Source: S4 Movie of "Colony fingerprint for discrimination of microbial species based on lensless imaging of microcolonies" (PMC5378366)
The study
The authors place a thin sealed chamber of LB-agar directly on a CMOS image sensor, light it from above with a blue LED, and record the shadow and scattering pattern that microbes cast on the sensor, with no lens. They test whether measurements from such images can be used to tell microbial species apart.

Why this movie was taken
It is one of five time-lapse movies, one per species; this one is Salmonella enterica NBRC 100797. A drop of cell suspension was put on the agar, covered with a cover glass and kept at 37°C. There is no stain or fluorescent marker: grey levels show only transmitted and scattered blue light. Single panel. Images were captured every 5 min; the printed clock runs from 00 h 00 min to 10 h 00 min. The full sensor area is 6.55 × 4.92 mm (pixel 3.2 µm); whether the movie shows all of it is not stated, and there is no scale bar. The species is assigned from the caption and file order; no label in the frames names it.

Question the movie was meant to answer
What can be seen of S. enterica on agar over time with lensless imaging, and how do size, brightness and pattern behave?

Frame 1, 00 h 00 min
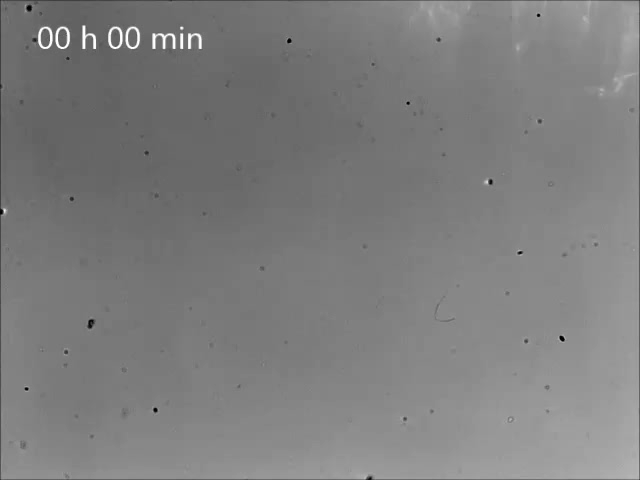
The system is a sparse population of *Salmonella enterica*, a rod-shaped, Gram-negative bacterium, caught between nutrient agar and a cover glass at 37°C. Each viable cell that stays put can found a colony: it takes up the peptides and amino acids of LB, elongates, divides and pushes its daughters outward. In rich medium at this temperature *Salmonella* is known to double roughly every 20–30 min after a lag in which it rebuilds ribosomes and enzymes. It can respire or ferment, so it should keep growing if the sealed chamber runs low on oxygen, though probably more slowly. It also carries flagella, but whether cells can swim or spread here depends on the liquid film left under the glass.

The experiment asks how founders become colonies, and how the colonies' size, darkness and pattern develop as packed cells scatter and block the light.

At 0 h no colony is recognisable. A single rod, about 2 µm long and under 1 µm wide, is smaller than one sensor pixel, so the founders are probably present but unseen. The scattered dark specks and the curved fibre are already too large to be single cells and are most likely debris, although cell clumps cannot be excluded; only growth will separate the two.

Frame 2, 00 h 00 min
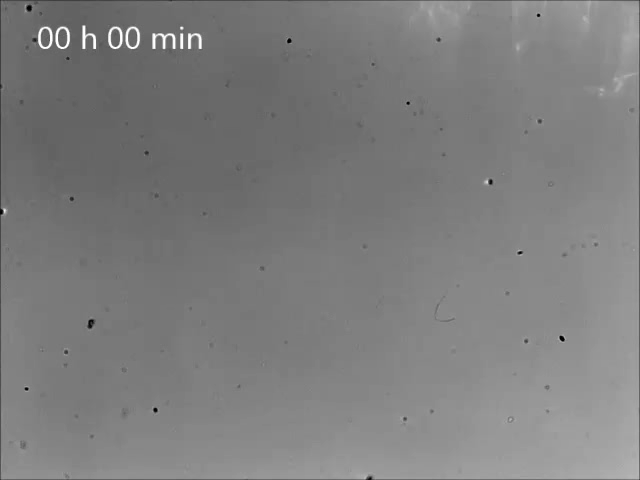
The *Salmonella* population shows no change here, and none is expected: the printed clock still reads 00 h 00 min, so no biological time has passed between these two frames. Every speck, and the curved fibre, keeps its place, size and darkness, and the faint differences in the background are no larger than compression noise.

The pair is still useful as a baseline. It shows how steady the picture is when the cells have had no time to grow, so a later spot that appears on clear agar, or a speck that widens and darkens steadily over several frames, can be credited to dividing cells. The founders, if present, remain below what the sensor can resolve, so this frame cannot say whether they are in lag or where they lie.

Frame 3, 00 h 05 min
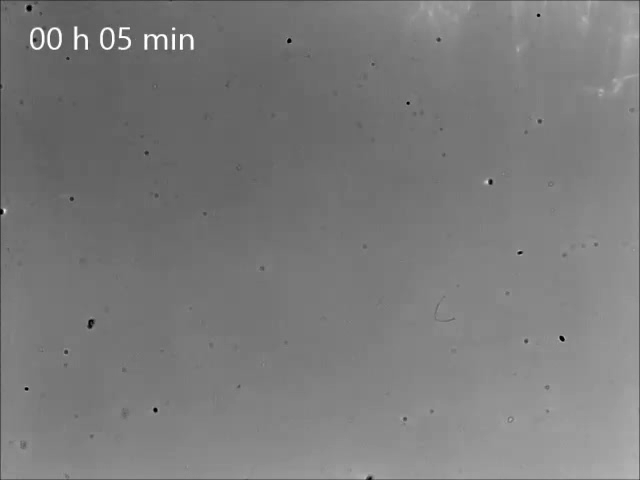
The *Salmonella* founders have made no visible growth in these first five minutes, which is what their biology predicts: the interval is only a fraction of one division cycle, even at full speed in LB at 37°C. Freshly deposited cells are probably still adjusting to the agar, but the frames cannot show this. No new spot appears on clear agar, and the dark specks and the fibre keep their size and darkness; the faintest marks vary only within compression noise.

The specks also hold their positions, so no flow or settling large enough to carry them is visible. That does not prove the liquid film is still, because the specks may be stuck to the glass, agar or sensor, and individual swimming cells would go unseen. Five minutes without growth is also too short to tell debris from cell clumps.

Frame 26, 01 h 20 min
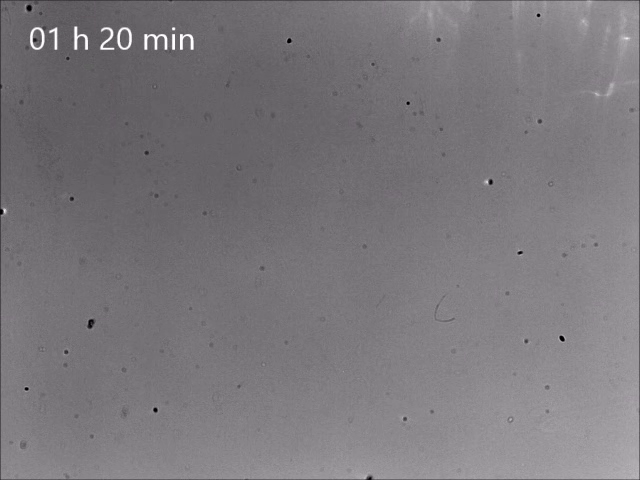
The *Salmonella* population has still formed no recognisable colony after 80 minutes, so the founders are either in lag or only a few divisions old. Even without a long lag, two or three doublings would turn one founder into about four to eight cells, a patch only a few sensor pixels across and one cell thick, which would scatter very little light. The frames cannot separate lag from this hidden early growth.

The dark specks and the fibre neither widen nor darken over 75 minutes. Clumps of actively dividing cells should probably have begun to expand by now, so this strengthens the debris reading, though dead or lagging clumps remain possible.

Faint spots and a grainy patch near the left edge become clearer by about 30 min, then stay the same, which fits easing video compression rather than division. This corrects my earlier baseline rule: a new spot counts as growth only if it keeps enlarging or darkening.

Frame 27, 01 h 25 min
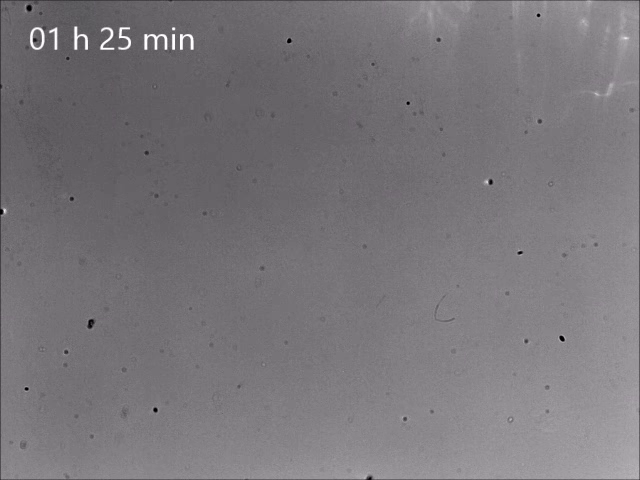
The *Salmonella* population makes no visible advance in these five minutes: no spot appears on clear agar, and the dark specks and the fibre keep their size, darkness and position. Even cells dividing every 20–30 min would add only about 12–19% to their mass in this time. Spread over a microcolony of a few cells, that is far too little extra scattering to register here, so the lack of change does not show that the cells are still in lag.

A few of the faintest marks look slightly softer than before, but this is within compression flicker and should not be read as cells dispersing or lysing. The colonies, if founded, probably still need several more doublings before they cast a recognisable shadow.

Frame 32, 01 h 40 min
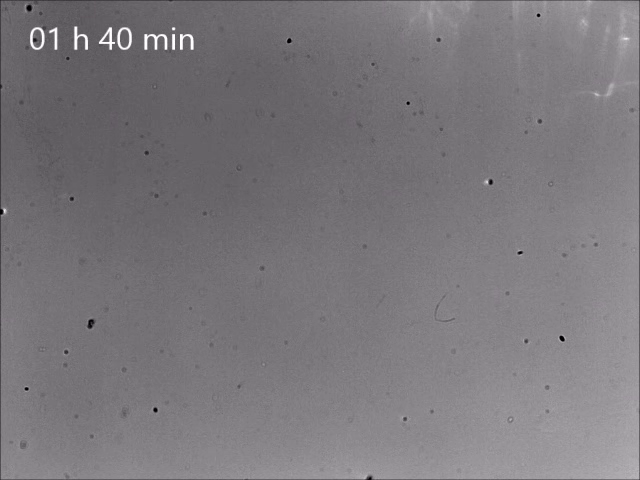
The *Salmonella* founders still show no visible colony growth, although fifteen minutes is now a sizeable part of a division cycle: cells doubling every 20-30 min would add about 40-70% to their mass. No spot on clear agar enlarges or darkens steadily. The dark specks, the fibre and the small faint spots grouped around some specks keep their size and place, while the faintest marks only soften or sharpen within compression flicker. None of these behaves like a dividing clump.

My 80-minute estimate of four to eight cells allowed for a short lag; with no lag at all it would have been about 6-16. By 100 minutes, that no-lag case gives roughly 10-32 cells per founder, a single layer probably only two or three sensor pixels wide. Such thin, mostly transparent patches could still go unseen, so lag and hidden division both remain possible, and neither arrest nor death can be inferred.

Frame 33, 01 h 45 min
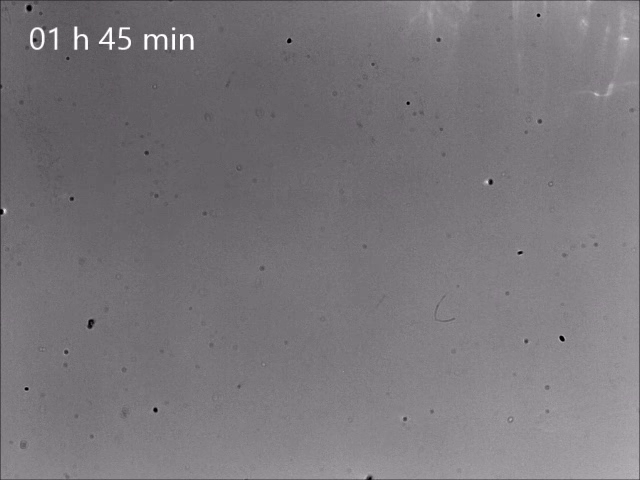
The *Salmonella* population again shows no visible growth between 1 h 40 and 1 h 45 min, as expected for an interval of only a fifth to a quarter of a division cycle. The dark specks, the small spots grouped around some of them and the fibre keep their size, darkness and place. Only the faintest marks sharpen or fade slightly, in no consistent direction and within compression flicker, so they show neither division nor cell loss.

Any dividing founders are probably still flat patches one cell thick, which absorb almost no blue light and scatter it only weakly. Visibility should depend on thickness as well as cell number: in other bacteria on agar, crowded daughters eventually buckle into a second layer, which would deepen the shadow. Nothing here shows that step yet, and lag remains equally compatible with the frames.

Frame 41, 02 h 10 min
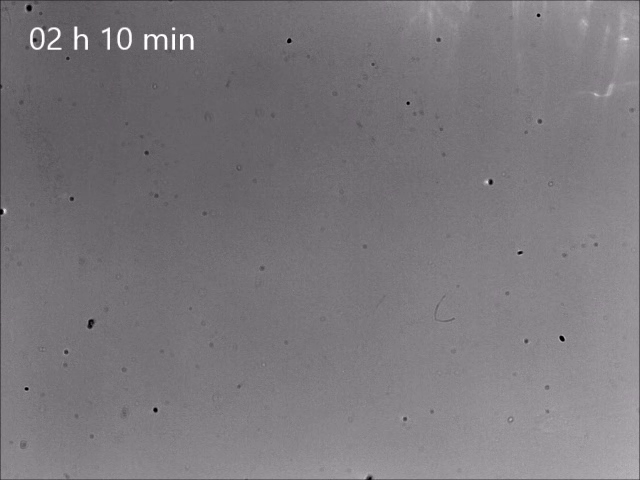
The *Salmonella* founders have now had about one full division time, 25 minutes, and the first trace of their growth is probably reaching the sensor. No single spot can yet be followed on clear agar, but about two dozen points there now pass, on average, some 1% more light than in the first hour, several times the random scatter; at 1 h 45 min they barely differed. Dividing cells held at fixed places would produce this. The dark specks and the fibre neither widen nor darken, although an active clump should have gained roughly 80-140% in mass, so they look still more like debris.

Without any lag, each founder would now have about 20-90 descendants, at most a single-layer patch some 15 µm wide; a lag of 40-60 minutes would leave roughly 5-25. If the movie shows the whole sensor, each movie pixel spans about 10 µm, so even the largest patch would cover only one or two. Hidden growth now fits the population better than continued lag, though single founders may still be waiting.

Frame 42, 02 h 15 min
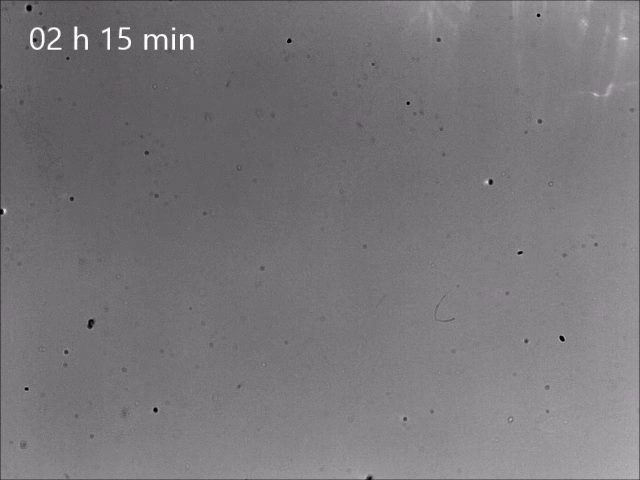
The *Salmonella* founders are at the edge of becoming detectable. The average brightening at the points on clear agar rises from about 1% to 1.4% in these five minutes, and a handful of them, including two that lie very close together, now stand just above the random variation on their own. No colony is yet obvious to the eye, as expected while each is probably a patch of a few tens of cells. The dark specks and the fibre keep their size and place, and the faint marks beside them change only within compression flicker.

The grainy patch near the left edge is worth testing as a dense deposit of cells from the drop. Crowded, dividing cells there should merge and change the patch as a whole, but its texture only shifts slightly, with no steady darkening or spread. It is therefore more likely a surface or background feature, though cells still in lag cannot be excluded.

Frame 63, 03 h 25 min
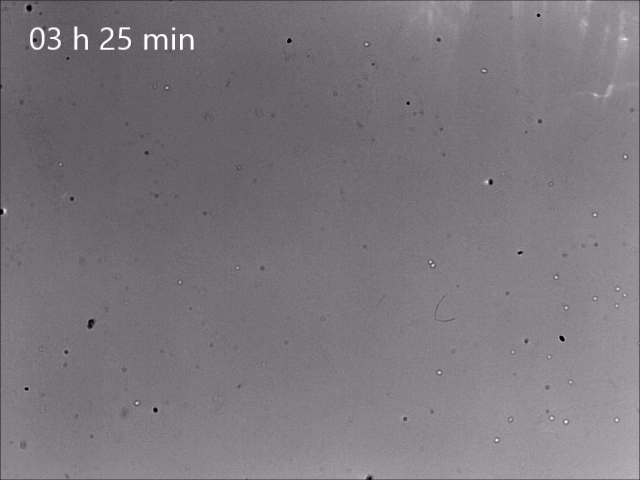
The *Salmonella* founders have become visible microcolonies, so at least some of the earlier quiet period was hidden division. About two dozen compact spots emerge on clear agar: a few can be picked out by about 2 h 20 min, most by 2 h 30 min and the last by about 2 h 55 min, all strengthening in place. Their staggered emergence probably reflects different lags, founder clumps of different sizes, or different growth rates; on LB agarose, sister *Salmonella* microcolonies are known to include fast and slow growers (PMC3145796). They are densest toward the lower right, probably because the drop left more cells there; close pairs probably come from neighbouring founders.

Their fixed positions suggest that daughters stay packed together instead of swimming away, although stray swimmers would be unseen.

The colonies do not darken first: they have bright centres and dark rims. Probably each small mound of cells, with a higher refractive index than its surroundings, acts as a weak lens, concentrating light more than it blocks it. Central brightness doubles about every 17 minutes from 2 h 30 to 3 h 20 min, probably faster than cell mass, as expected if thickening also strengthens the lens. The old dark specks and fibre do not grow, further supporting debris.

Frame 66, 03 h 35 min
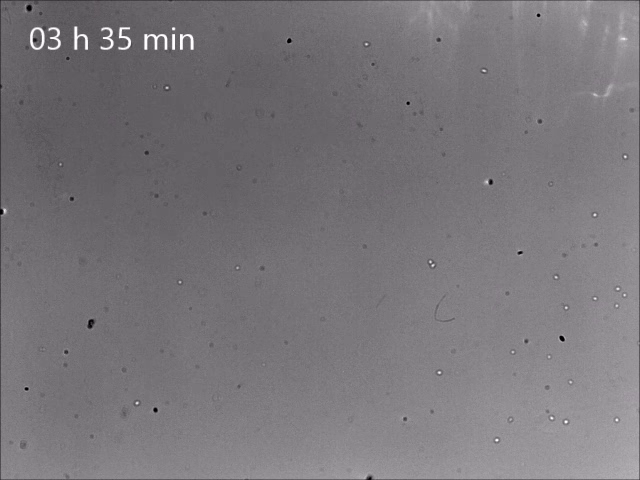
The *Salmonella* microcolonies are growing measurably even over ten minutes. Every one of them brightens at its centre, by about a third on average (roughly 20-40%), close to the 26-41% mass gain expected of cells doubling every 20-30 min. The match is suggestive only, because central brightness depends on the mound's shape as well as its mass. The outlines change far less: a mound that grows in both width and height should widen by only 8-12%, under one movie pixel for spots this small. Close pairs remain separate and no spot moves.

The weaker spots brighten in about the same proportion as their bright neighbours, so they look like younger or smaller colonies growing at a similar rate, which fits different lag times or founder numbers. The faint ring beside a colony on the sparse agar toward the upper left has been there since the first hour and does not change, so it is not a late microcolony.

The bright spots are partly diffraction patterns, so their width cannot be read directly as colony diameter or cell number.

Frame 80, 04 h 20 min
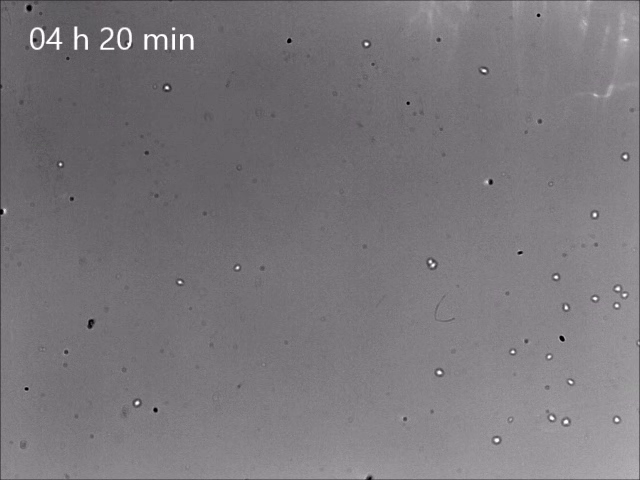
The *Salmonella* microcolonies are growing steadily: across the field their centres brighten about twofold, their dark rims widen and deepen in place, and most outlines become about 1.4 times as wide. Cells doubling every 20-30 min would multiply their mass about 3-5-fold in 45 minutes, widening a mound roughly 1.4-1.7-fold if width and height grow together, so the frames fit the slow end; diffraction, which adds a nearly fixed halo, would also make the growth look smaller than it is. The stronger focusing fits thickening, weakly absorbing mounds, so light loss does not yet dominate. Many centres now reach the display's ceiling, so further brightening would be hidden.

Late colonies follow the same course: several weak spots on the left and lower right become bright, consistent with delayed founding rather than poor growth. The closest pair, near the fibre, develops touching rims but keeps two centres, so optical overlap may precede cell contact. A few colonies look oval, perhaps from adjacent founders or uneven packing.

The few faint rings among the colonies have been present since the first hour and neither strengthen nor fade, so they are probably debris or dead clumps.

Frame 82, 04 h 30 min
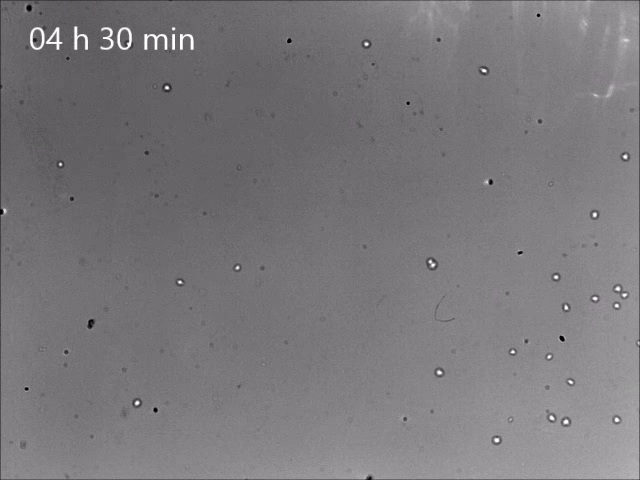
The *Salmonella* colonies keep dividing through these ten minutes, and the enlargement is small but consistent: almost every outline widens, typically by about 7%, close to the 8-12% expected of mounds whose cells double every 20-30 min. Because nearly all colonies shift the same way by a fraction of a movie pixel, this is growth rather than flicker. Dark rims, including those around the closest pair and the colony nearest the upper left, strengthen. Centres stay at the display's ceiling, so the mounds still appear to focus more light than they block; no colony shows the central darkening that a thicker, strongly scattering mass might produce.

The oval colonies keep their shape and orientation, and the closest pair keeps two centres, so neither rounding nor merging is visible. Nor does any colony spread outward or shed a visible satellite, consistent with daughters staying packed in place.

No new colony emerges, and the faint rings still do not strengthen alongside their growing neighbours, which makes debris or arrested clumps more likely.

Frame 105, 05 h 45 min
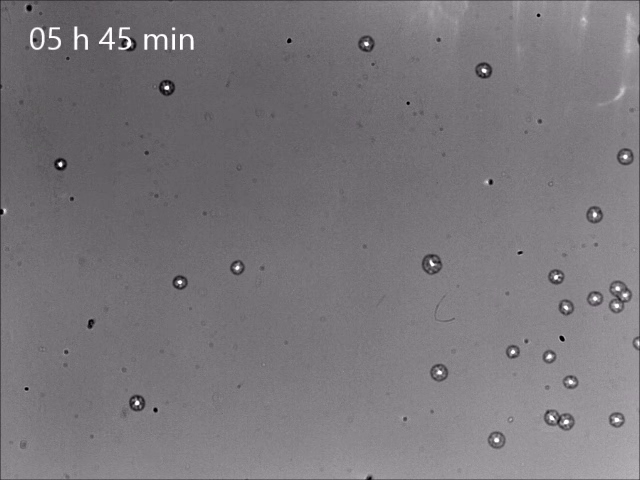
The *Salmonella* colonies are expanding strongly: over 75 minutes most outlines become about 1.6-1.7 times as wide, and the colony edges move outward faster and faster, from roughly 20 to 35 µm per hour if the movie shows the whole sensor. If height kept pace, mass would double about every 35 minutes. Doubling every 20-30 min would have widened the mounds about 1.8-2.4-fold, so growth is somewhat slower than that, or the fixed diffraction halo around the small early spots hides part of it.

Each colony now has a small bright centre, a broad mottled grey zone and a dark rim. The bright centre widens far less than the outline, probably because the larger mound refracts and scatters more light away from its middle.

Neighbours now meet. The closest pair, near the fibre, loses its two distinct centres by about 5 h 05 min, leaving one irregular centre inside a nearly round outline, which suggests that its cell masses have merged. Rims of the lower-right pair and trio now touch or overlap. Several oval colonies round up, as outward growth dilutes their founding asymmetry.

The faint rings stay unchanged through several possible doublings, making slow growth unlikely and debris or arrested cells more likely.

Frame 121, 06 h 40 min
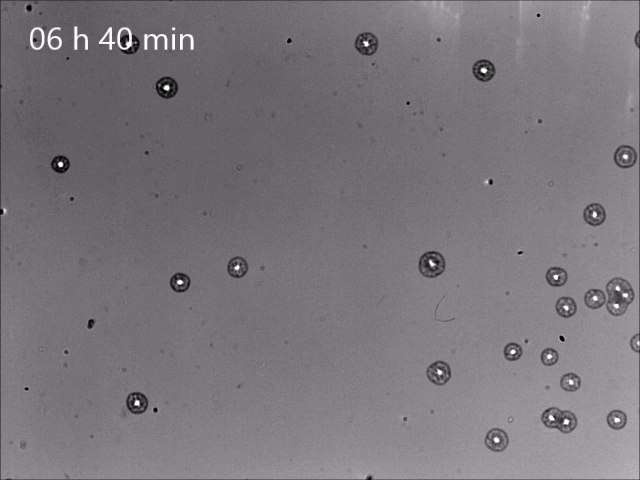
The *Salmonella* colonies now expand at a nearly steady edge speed, so their growth in proportion to size is slowing. Over 55 minutes isolated outlines become about 1.3-1.4 times as wide and crowded lower-right ones about 1.25-1.3. If height kept pace, mass would double in roughly 40-50 minutes, slower than before. In *E. coli* colonies a constant edge speed, about 45 µm per hour on hard agar, comes from a fringe of fixed width that pushes outward, set mainly by mechanics rather than nutrients (PMC6411370); the isolated edges here move at about 35 µm per hour if the whole sensor is shown, so the same may hold under this cover glass. The crowded colonies already lag, at about 25-30 µm per hour, an early hint that neighbours affect one another.

Each bright centre stays narrow while the surrounding zone widens and darkens into mottled rings, suggesting stronger scattering from thicker or broader mounds.

The lower-right trio shares one lobed outline, its inner rims fading from about 6 h 15 min, so its cell masses have probably joined while keeping separate centres. The neighbouring pair does the same by the end of the interval: a two-lobed outline remains, but the rims between its two centres have almost gone. The pair that merged earlier is now the largest colony, probably because it had two founders. No colony sheds visible satellites.

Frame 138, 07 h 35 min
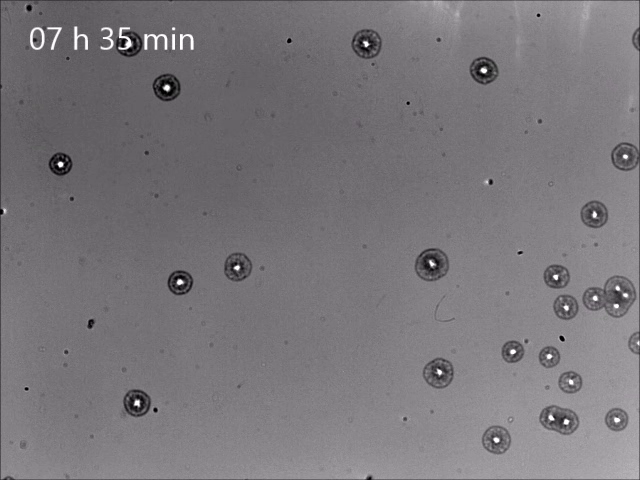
The *Salmonella* colonies keep widening, with edges that only begin to slow. Over 55 minutes isolated outlines become about 1.2-1.3 times as wide and crowded ones 1.15-1.2, and the edge speed of isolated colonies drifts from about 34 down to 29 µm per hour if the whole sensor is shown. A fringe that pushes outward at nearly constant speed fits this better than exponential growth; whether mechanics or supply limits that fringe cannot be read here.

Crowding now clearly matters: the lower-right singles gain only about two-thirds of the width that isolated colonies do, and the trio gains little. Shared depletion is plausible. The small outlying colony at far left gains nearly as much as its larger isolated neighbours, so small size alone does not slow growth.

The lower-right pair fills in its waist, leaving one smoother outline with two centres. The trio's waist fills in too, and a fourth colony meets it by about 7 h 05 min. Their touching rims first form a dark double line, which then fades to a bare trace by the end of the interval, so the cell masses are probably joining there as well.

The largest colony, near the fibre, which grew from the merged pair, darkens around its bright centre inside a paler margin, suggesting a thicker core and thinner edge.

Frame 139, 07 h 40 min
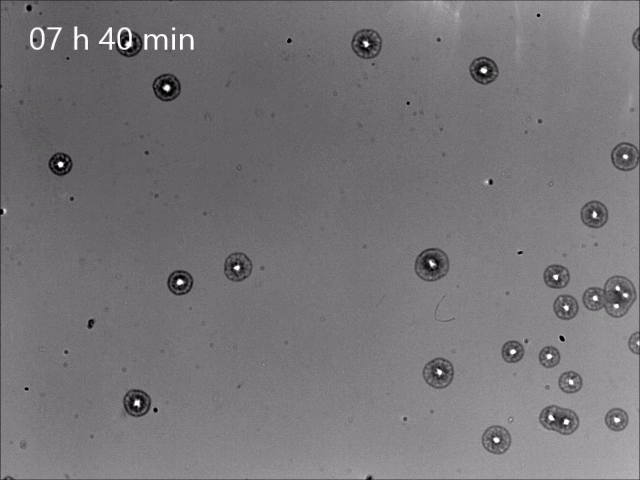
The *Salmonella* colonies are still creeping outward: nearly every outline widens over these five minutes, typically by about 1-2%. This is a fraction of a movie pixel, so it confirms continued expansion but says little about any single colony's pace. The trio and the lower-right pair keep their joined outlines and separate centres. Between the trio and the fourth colony only a trace of a dividing line remains, so these masses are close to being one.

The colonies also keep distinct optical types. Two neighbours left of centre are similar in size, yet one has a dark interior with a sharp pale ring, while the other is paler and finely mottled. Because they share nearly the same surroundings, local nutrient supply is unlikely to explain this alone. They probably differ in thickness or profile, perhaps from how each mound sits between agar and glass, so darkness alone is a poor measure of cell number.

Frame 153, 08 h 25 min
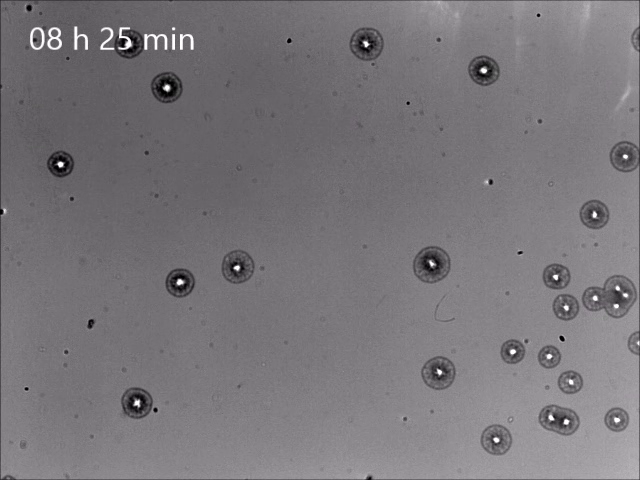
The *Salmonella* colonies are now slowing, and the slowdown depends on their surroundings. Over 45 minutes, most isolated colonies on the left widen gradually by about 9-17%, while the crowded lower-right singles gain only about 4-7%. The trio and the joined pair barely enlarge. Right-hand colonies with more room fall between, at about 5-10%, so the influence seems to reach over a millimetre or more. This strengthens the case for neighbours sharing a depleted supply of nutrients or oxygen, or accumulating acid, though the frames cannot say which. A difference between the two sides of the chamber could also contribute.

Several isolated colonies develop a dark core inside a broader, paler margin, probably a thick centre behind a thinner advancing edge. The paler of the two neighbours left of centre also darkens around its bright middle, so the optical types I separated may partly be growth stages.

The last trace of a boundary between the trio and the fourth colony disappears by about 8 h 00 min, leaving one outline with a notched neck and four bright centres, so all four cell masses have probably joined. No new colony appears.

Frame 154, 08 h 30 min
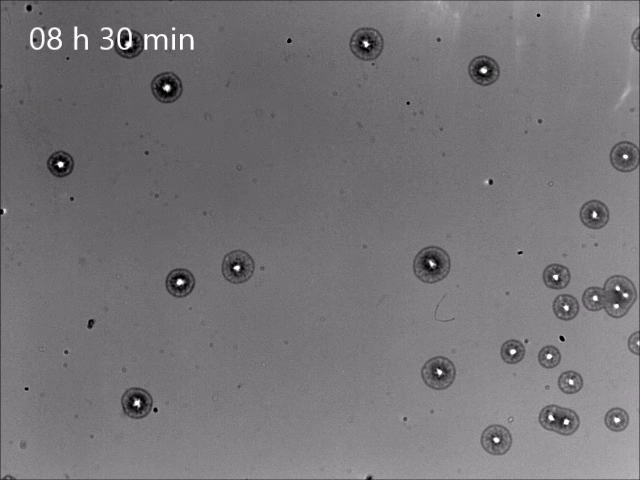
The *Salmonella* colonies show almost no expansion over these five minutes, which does not mean they have stopped growing. Averaged over all of them the outlines widen by well under 1%, too little to judge in any single colony. Bright centres and dark cores hold steady, and the slight shifts in interior mottling are within flicker. The joined group of four keeps its single outline and its four centres, and no colony disperses or sheds a visible satellite.

One contrast qualifies my idea that darkness partly tracks growth stage: the small isolated colony at far left is much darker inside than lower-right singles of nearly the same width. Crowding need not be the reason, because right-hand colonies with plenty of room are pale too; across the field, interior darkness follows left-right position as closely as it follows crowding. Uneven illumination or a different gap between agar and glass could produce this, so paleness cannot be read as thinness.

